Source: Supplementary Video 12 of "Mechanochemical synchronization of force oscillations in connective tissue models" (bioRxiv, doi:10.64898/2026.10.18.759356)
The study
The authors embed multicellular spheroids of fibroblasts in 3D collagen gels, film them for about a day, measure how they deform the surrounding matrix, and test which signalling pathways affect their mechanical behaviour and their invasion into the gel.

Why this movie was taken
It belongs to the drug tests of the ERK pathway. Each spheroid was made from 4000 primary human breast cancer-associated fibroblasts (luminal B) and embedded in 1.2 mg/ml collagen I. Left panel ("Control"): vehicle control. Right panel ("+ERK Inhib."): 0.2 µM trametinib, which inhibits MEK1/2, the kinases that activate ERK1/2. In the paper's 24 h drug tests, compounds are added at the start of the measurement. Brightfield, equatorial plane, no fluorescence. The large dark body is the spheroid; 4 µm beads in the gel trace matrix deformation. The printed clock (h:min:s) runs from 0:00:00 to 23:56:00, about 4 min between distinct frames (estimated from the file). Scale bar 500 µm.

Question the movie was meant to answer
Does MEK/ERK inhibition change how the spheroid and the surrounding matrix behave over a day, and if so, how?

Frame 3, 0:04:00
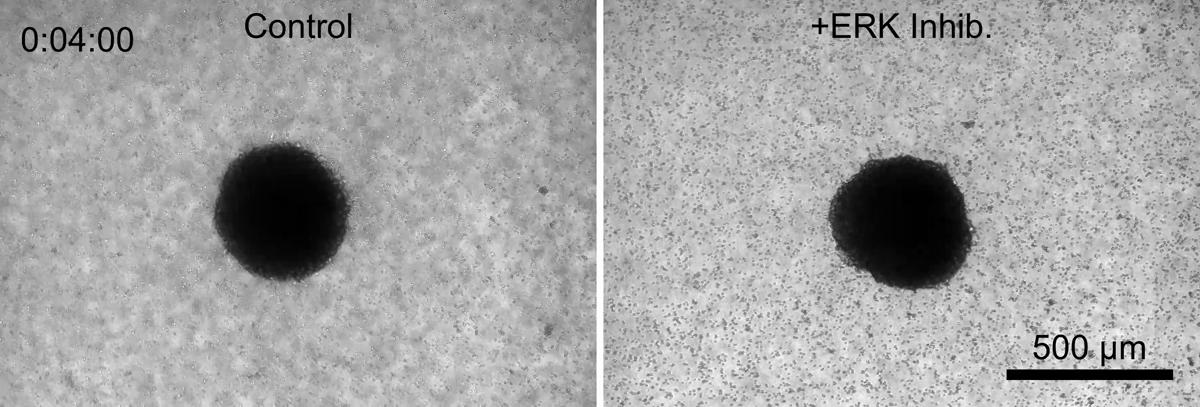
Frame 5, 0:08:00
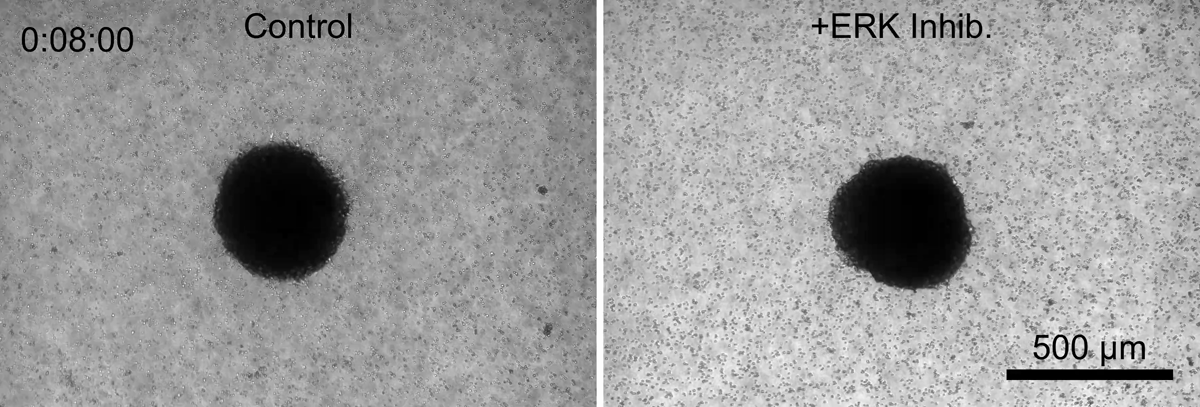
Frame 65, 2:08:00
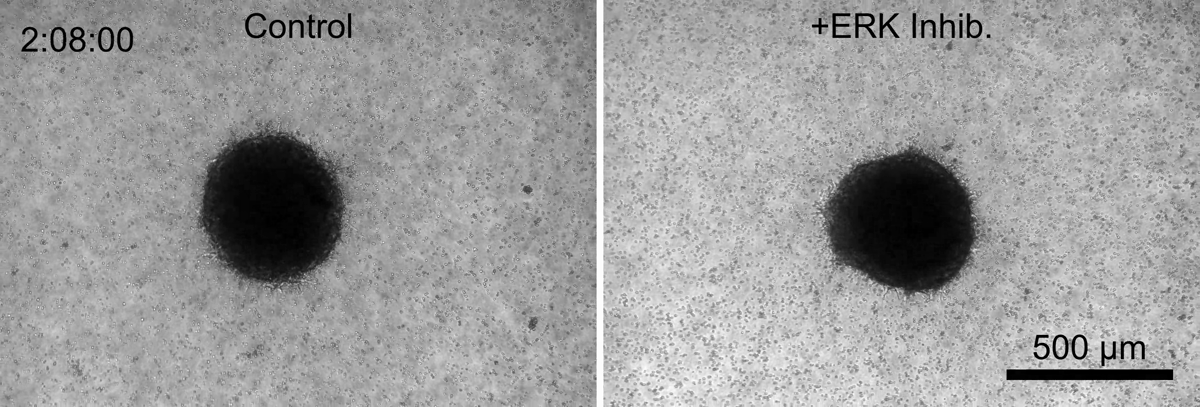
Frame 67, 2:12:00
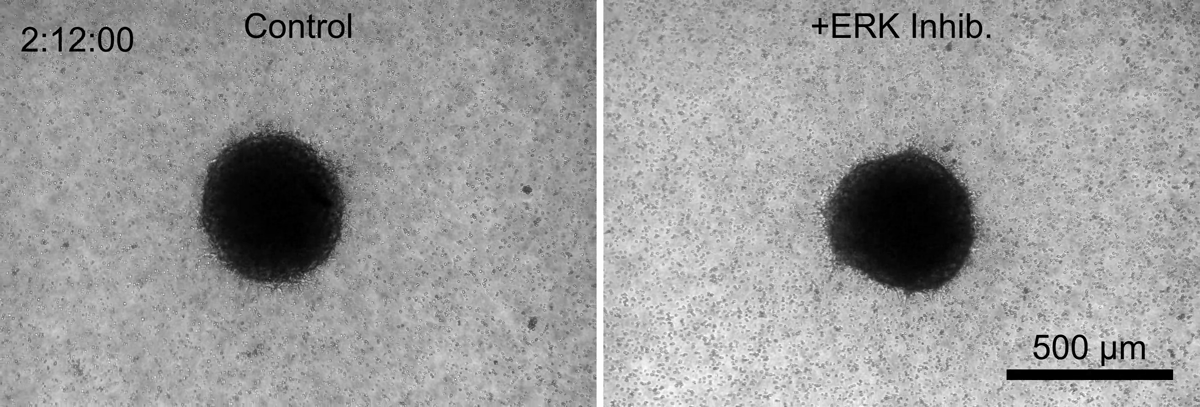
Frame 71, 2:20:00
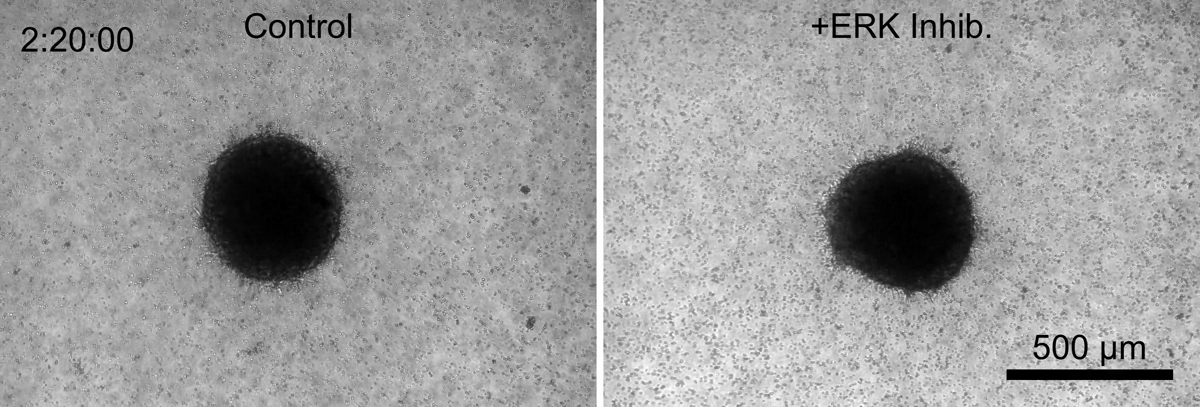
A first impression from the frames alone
Each control pulse looks like a fast collective release followed by a slow reload. At 2:08 the gel springs out by about 4 µm on all sides within one 4-minute step. The cells then need roughly 8-12 minutes to reel it back, and later cycles repeat about every 15-25 minutes. Independent cells would average out, so thousands of cells must relax nearly together. The asymmetry suggests a relaxation oscillator in which slow tension build-up triggers abrupt letting go, rather than periodic active squeezing. The synchronising signal could be tension through the mass and fibres, calcium through gap junctions, or an ERK wave. This is inference, and 4-minute sampling cannot separate a simultaneous release from a fast wave.

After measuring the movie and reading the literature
Fibroblast balls suddenly let go, then pull again
The control fibroblast ball repeatedly loosens its pull on the gel on all sides within about 4 minutes and usually regains it in about 8, a pulsing that the authors already describe and first published in 2020, and that in their data begins with a brief extra squeeze rather than only letting go.

Fibroblast spheroids pull the surrounding collagen inwards all day. The first reader noticed that the control spheroid at 2:08 seems to let go at once and then reel the gel back, and proposed a relaxation oscillator.

What could not be tested comes first. The movie is brightfield with 4-minute steps, so it says nothing about calcium, ERK or RhoA, cannot order a wave, and cannot show a squeeze lasting a few minutes. My test for such a squeeze was mixed.

The observation is real. Between 2:04 and 2:08 every tracked gel patch moved outward, 3.6-4.7 µm in each of eight directions, fading with distance; the loss was made up in about 8 minutes. Drift was a few tenths of a micrometre. The control had 51 such events above 4 µm, the trametinib panel none, and all 51 were outward in all eight sectors. Where force recovered before the next pulse, recovery outlasted release in 24 of 38, tied in 12 and was shorter in 2; 12 more did not recover in time. SI Video 1 (27 of 42) and SI Video 14 (24 of 29; 31 of 43) agree.

The interpretation is partly supported. Release is collective within a frame and most cycles are asymmetric. 'Rather than periodic active squeezing' is not supported. In the 4000-cell panel of SI Video 14, at 2-minute steps, pulling slows to a plateau and then quickens just before release in 27 of 37 events. In the 16000-cell panel it does not (23 of 44), and in both 4-minute traces the last step is weaker (11 of 46, 8 of 42), as expected if release begins within it, but no support. The stronger evidence is the authors': a brief rise before each drop (Fig 1c) and, in microtissues, calcium peaking about a minute before compression (ED Fig 20).

The finding is in the source paper: text, control against trametinib in Fig 3 and ED Fig 11, waves, calcium and gap junctions in Fig 7. The same laboratory's 2020 eLife paper already showed synchronised twitches, with an example of 15-minute contraction and 5-minute relaxation, in the same kind of spheroid.

The only thing left over is whether a longer wait gives a bigger release. It held in one of four traces. I treat it as a weak lead; one-minute data from several spheroids would settle it.

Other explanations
1. Slow build-up to a threshold with no active squeeze (first reader): about 18%. For: fast fall and slower rise in most recovered events; drop size follows the preceding interval in one panel (rho 0.72); no pre-release squeeze in the main movie (11 of 46), though sampling is too coarse. Against: reload slows to a plateau before release in the 4000-cell panel; peak level is no more constant than trough level (SD 1.51 against 1.24 µm); drop-interval relation absent in main control (rho 0.11) and SI Video 1 (0.01); the authors' brief force rise and onset calcium wave. A relaxation oscillator with an active trigger fits either view.
2. Simultaneous release versus fast wave: not separable here. Authors' speeds for 4000 cells, about 1300 and 2350 µm/min, come from one qualifying pulse in each of two spheroids; half the circumference would be crossed in under a minute.
3. Rupture or slip of collagen or adhesions: about 9%. Authors report no visible network rupture in SI Video 7; most drops recover before the next. Adhesion slip not excluded.
4. Stage, focus, drift or splicing: under 3%. All 51 events are outward in every sector, drift 0.2-0.3 µm, decays with distance, repeats in independent movies.

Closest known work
Nearest: PMC7192581, eLife 2020 (opened), same laboratory, 4000 primary Luminal B cells in collagen, Fig 6: twitches 'synchronized across the whole spheroid', isotropic inward-outward motion, one example with 15 min contraction and 5 min relaxation, fast signal inferred, origin unknown. Same observation and same asymmetry; no ERK test. 
Source preprint PMC13738475 / 10.64898/2026.10.18.759356 (opened): same phenomenon with wave, calcium and drug data; does not name a relaxation oscillator. 
PMC3653915, PLoS One 2013 (passages read): periodic calcium oscillations with small contractions in single myofibroblasts, 65-84 s on silicone; much faster, single cell. 
Left as new: nothing in the observation; only the weak drop-size relation under novel_case.

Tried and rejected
Pre-release squeeze: one panel for (27 of 37), one null (23 of 44), two 4-min traces opposite (11 of 46, 8 of 42); SI Video 7 null, step size near noise and no positive control, so not informative. Constant release threshold: not supported (peak SD 1.51, trough SD 1.24 µm, 4000-cell panel). In the main control drop size was weakly negatively related to the following interval (rho -0.32, p=0.04), opposite to what longer recovery after bigger drops would give; not corrected for multiple tests. Full recovery is not universal: 12 of 50 main-control and 8 of 37 4000-cell events did not regain their level before the next. Event counts depend on threshold (58, 51 or 43 in the main control). Even-numbered frames unavailable, so finer timing not testable. First PIV script failed and was rewritten. Seven literature searches gave two relevant earlier papers.

